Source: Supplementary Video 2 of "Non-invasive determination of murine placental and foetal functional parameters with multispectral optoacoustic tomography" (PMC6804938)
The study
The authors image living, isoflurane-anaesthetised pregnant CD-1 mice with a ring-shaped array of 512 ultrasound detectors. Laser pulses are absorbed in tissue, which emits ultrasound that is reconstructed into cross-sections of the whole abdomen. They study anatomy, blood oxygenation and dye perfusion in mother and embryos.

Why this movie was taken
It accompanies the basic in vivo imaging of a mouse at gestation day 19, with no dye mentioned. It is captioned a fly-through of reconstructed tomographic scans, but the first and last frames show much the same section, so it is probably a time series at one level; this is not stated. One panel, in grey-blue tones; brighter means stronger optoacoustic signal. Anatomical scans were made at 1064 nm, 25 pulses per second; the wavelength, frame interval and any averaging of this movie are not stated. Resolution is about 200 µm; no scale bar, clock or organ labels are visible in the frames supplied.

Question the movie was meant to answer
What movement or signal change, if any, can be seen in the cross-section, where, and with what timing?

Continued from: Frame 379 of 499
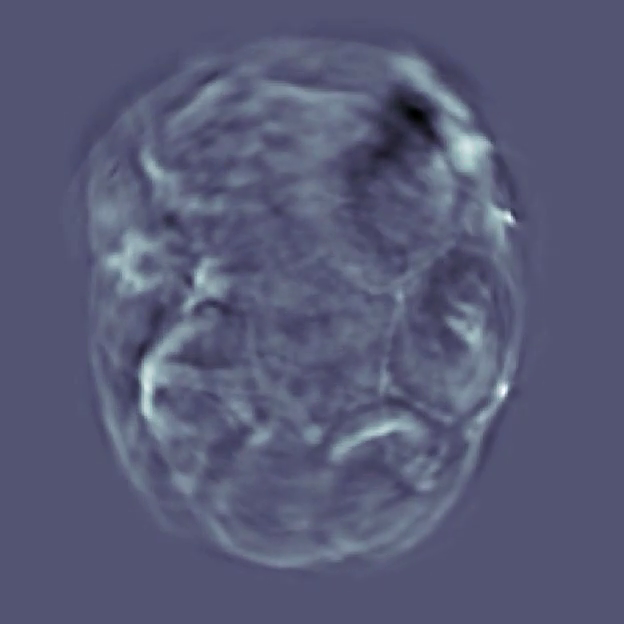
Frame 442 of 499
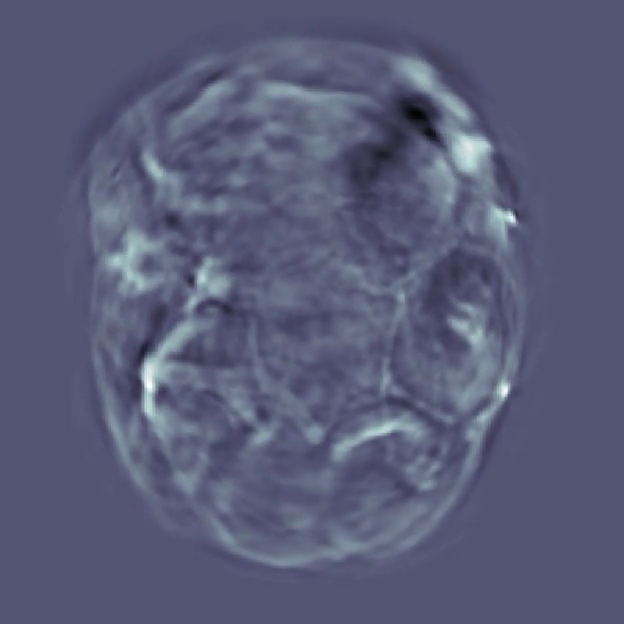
The mother's viscera finish a small damped swing and then rest, as they did from frame 129 to 192, which these frames show again. The organs are slightly past rest at about frame 380, rebound by about 0.2% of the body's width near 387 and are steady by about 392. The fine central strands are clear and the rounded neighbour's wall meets the septum at a well-defined junction. These features then hold to frame 442. The deep absorbing band stays arched, the opposite-flank cluster keeps its resting form, and the flank compartment keeps its streaked core, so the push left no lasting rearrangement of these organs.

No further excursion occurs in these frames. The still period is what remains of a cycle of about 91 frames after a push lasting about 18, so it does not point to an irregular or missed breath. Widely spaced breaths under isoflurane remain the likeliest explanation.

The compartment shows no movement beyond that of its surroundings, and no absorbing structure clearly brightens or dims relative to the rest, so there is no evidence here of foetal activity. The scaling of each image to its own extremes would hide a change shared by all tissue.

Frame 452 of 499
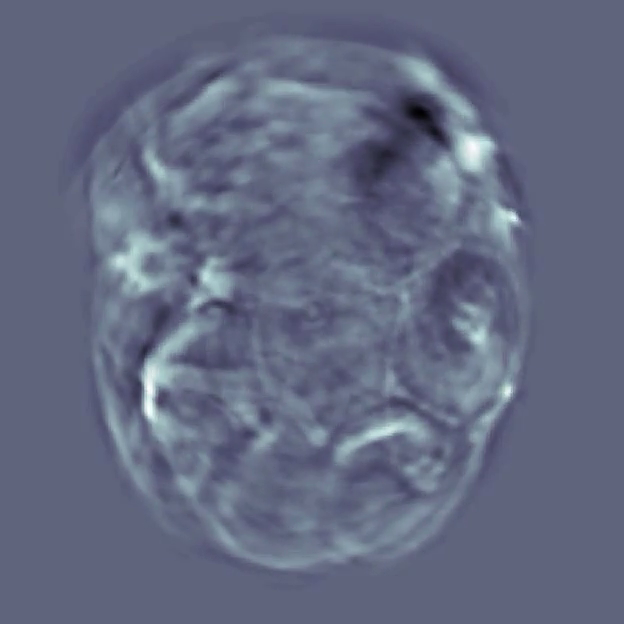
The mother's viscera stay at rest until about frame 448, then shift slightly together by frame 452, most likely as a breath begins to push them within or through the imaging plane; this is the onset seen at frame 202, shown again. The septum and three-way junction blur as movement starts, and the fine central strands fade. The opposite-flank cluster, the flank compartment's streaked core and its body wall all move the same way by nearly 1% of the body's width, so the compartment is probably carried passively.

The deep absorbing band remains arched, as at the other starts. This start comes about 91 frames after the one near 361, but that interval repeats the one between 111 and 202 and adds no new evidence. Two separate intervals of about 91 to 92 frames look regular and favour breathing, though without a stated frame interval they do not exclude uterine or gut contraction. The background brightens too, so there is no evidence of more blood.

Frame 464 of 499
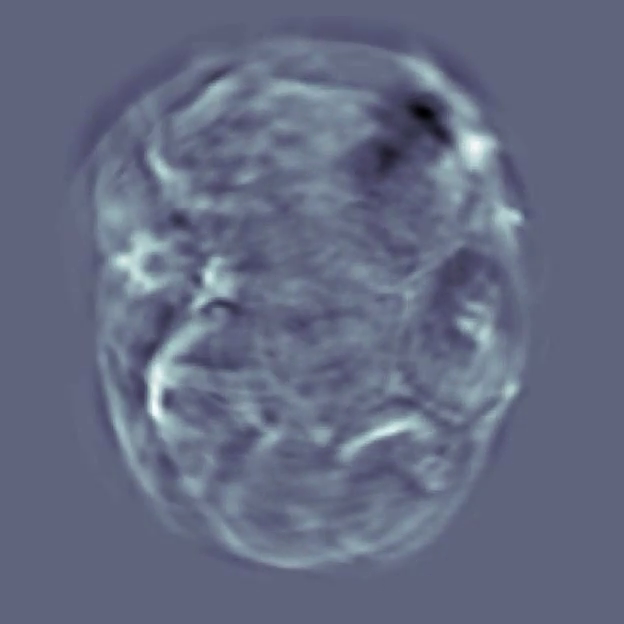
The displacement that starts near frame 448 grows to its full extent and begins to reverse, most likely a maternal breath reaching its peak, as in frames 202 to 214, which these frames repeat. The deep absorbing band is still arched at 454, flattens over about 456 to 458 and is nearly straight around the turn at 459 to 460. The opposite curved band loses its kink and becomes a smoother arc. At the turn the flank compartment has moved by about 3.6% of the body's width and the section has enlarged by about 3%. By 464 nearly half of the movement has been undone, so the position is not held.

The septum and the oblique wall beneath the rounded neighbour become more visible around the turn, when the tissue is briefly slow, although they stay fainter than at rest. Their blurring is therefore probably partly motion and partly a slip through the section. The compartment's core travels with its surroundings, pointing again to passive carriage and not foetal movement.

The fast onset, general enlargement and prompt reversal favour breathing over uterine or gut contraction. Tissue and background dim and rebrighten together, so blood content need not have changed.

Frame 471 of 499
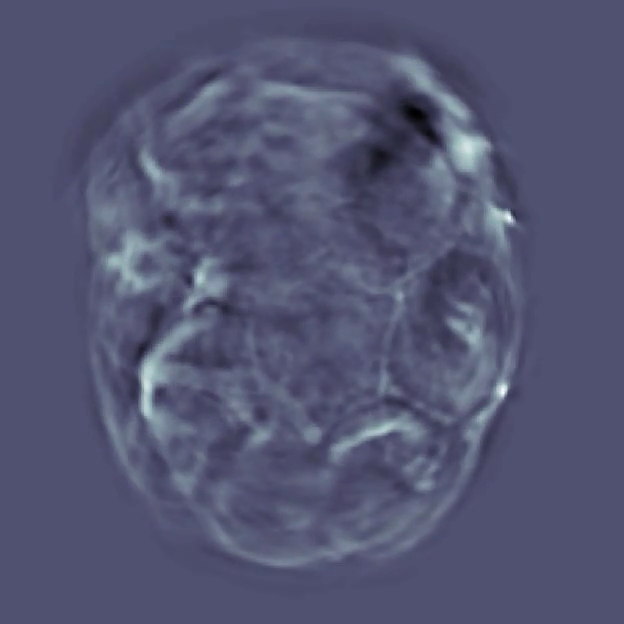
The mother's viscera spring back, most likely as she exhales and elastic recoil returns the organs to rest, as in frames 214 to 221, which are shown again here. The return is continuous: about a quarter of the displacement remains at frame 466, rest is crossed at about 468, and by 471 the organs are about 0.4% of the body's width past it. Between 467 and 470 the septum sharpens down to the deep absorbing band, and the three-way junction and fine central strands re-emerge. Both flanks, the opposite cluster and the compartment's core move the same way, again pointing to passive carriage. The deep band regains its bend and the opposite curved band its kink.

The event lasts about 18 frames, and its fast onset, prompt reversal and small overshoot favour breathing over uterine or gut contraction. At 25 frames per second, the spacing of about 91 to 92 frames would mean roughly 16 breaths per minute. Isoflurane-anaesthetised mice typically breathe 30 to 60 times per minute (PMC6154312), so this would suggest deep anaesthesia, but only if the frame rate is right. Tissue and background dim together, so this shows no loss of blood.

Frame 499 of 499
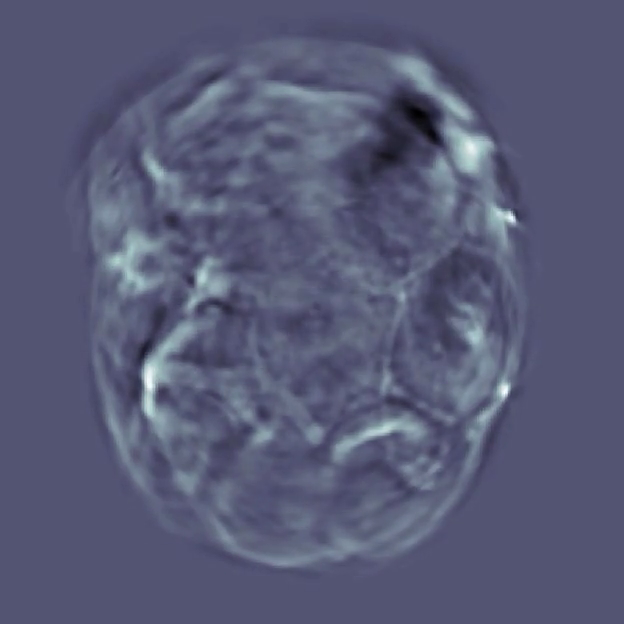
The mother's viscera settle and rest through the end of the recording, repeating frames 221 to 249. The organs drift back from a slight overshoot, rebound by about 0.25% of the body's width near frames 478 to 479 and then hold still, as soft tissue settles after a push. The deep absorbing band stays arched, the septum and three-way junction persist, and the flank compartment's core only softens slightly. At a spacing of about 91 to 92 frames, the next displacement would fall after the movie ends, so this quiet period fits the cycle.

Across the movie there are three separate excursions, near frames 25, 118 and 210 at their peaks, each shown twice. All are full-sized and alike: organs on both flanks move together, the section enlarges by about 3 to 4%, and the contents recoil with a small overshoot. Slow maternal breathing explains this best, although the missing frame interval leaves uterine or gut contraction possible. No foetal movement separate from the surrounding tissue was evident. Signal changes shared by all tissue would be hidden because each image is scaled to its own extremes, so the movie tests neither viability nor oxygenation.

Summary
Breathing most likely drives this system. An anaesthetised mother's diaphragm pushes her near-term abdominal contents outward, and they then recoil elastically. The movie shows three such excursions, peaking near frames 25, 118 and 210, and then the same sequence again: frames 251 to 499 repeat 1 to 249. Repeats near 275, 368 and 460 are therefore not independent. All three excursions are alike. The flank compartment moves by about 3.5% of the body's width and the opposite wall by about 2% in the same direction, while upper and lower organs spread apart. The cross-section grows by about 3 to 4% in area. The organs turn without a hold, return, swing slightly past rest and settle. Between excursions they stay within about 0.1% of the body's width.

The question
Partly answered. Reversible movement is visible on both flanks, clearest in the flank compartment, its septum and the deep absorbing band, which straightens near each peak. Each excursion lasts about 17 to 18 frames, with about 10 above half height. Onsets near 17, 108 and 199 are about 91 to 92 frames apart, giving only two independent intervals. At an assumed 25 frames per second that is about 3.7 seconds, or 16 per minute; true timing is unknown. Breathing fits best because the whole section enlarges and recoils. In gravid rabbits, uterine contractions instead occur as scattered patches lasting a few seconds (PMC6882407), but the movie alone does not exclude uterine or gut contraction. No foetal movement separate from the surrounding tissue was seen. Whole-image brightening and dimming reaches the background, and each image is scaled to its own extremes, so an overall change in blood signal cannot be judged. Each frame also seems to average about five acquisitions, which would blur a heartbeat. The recurrences favour repeated imaging at one level over a steady fly-through.

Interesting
First, still periods fill about four-fifths of each cycle. Isoflurane-anaesthetised mice typically take snatched breaths of about 200 ms, 30 to 60 times per minute (PMC6154312), so 16 per minute, if real, would mean deep anaesthesia. Maternal oxygenation could suffer, although in rats the placenta lost far less oxygen saturation than maternal skin during maternal hypoxia (PMC5232166). I am fairly confident of breathing, but not of its rate or any foetal effect. Timestamped imaging with a respiration sensor, maternal oximetry and graded isoflurane would test this.

Second, the crowded viscera recoil like a lightly damped elastic mass. After the second and third excursions they overshoot rest by over a tenth of the peak, rebound about seven frames later and settle; the first overshoot is smaller. The opposite wall also peaks one to three frames after the compartment. The pattern recurs, so I am moderately confident, but movement through the section or breathing effort could contribute. Volumetric tracking gated to a respiration sensor would separate these.

Third, thin walls meet at a three-way junction beside the flank compartment. They fade during each push and return unchanged at each rest. Neighbouring soft sacs pressed together could form it. I am fairly sure the walls are real, but unsure they are foetal. Adjacent sections, co-registered ultrasound and matched post-mortem sections would identify them.

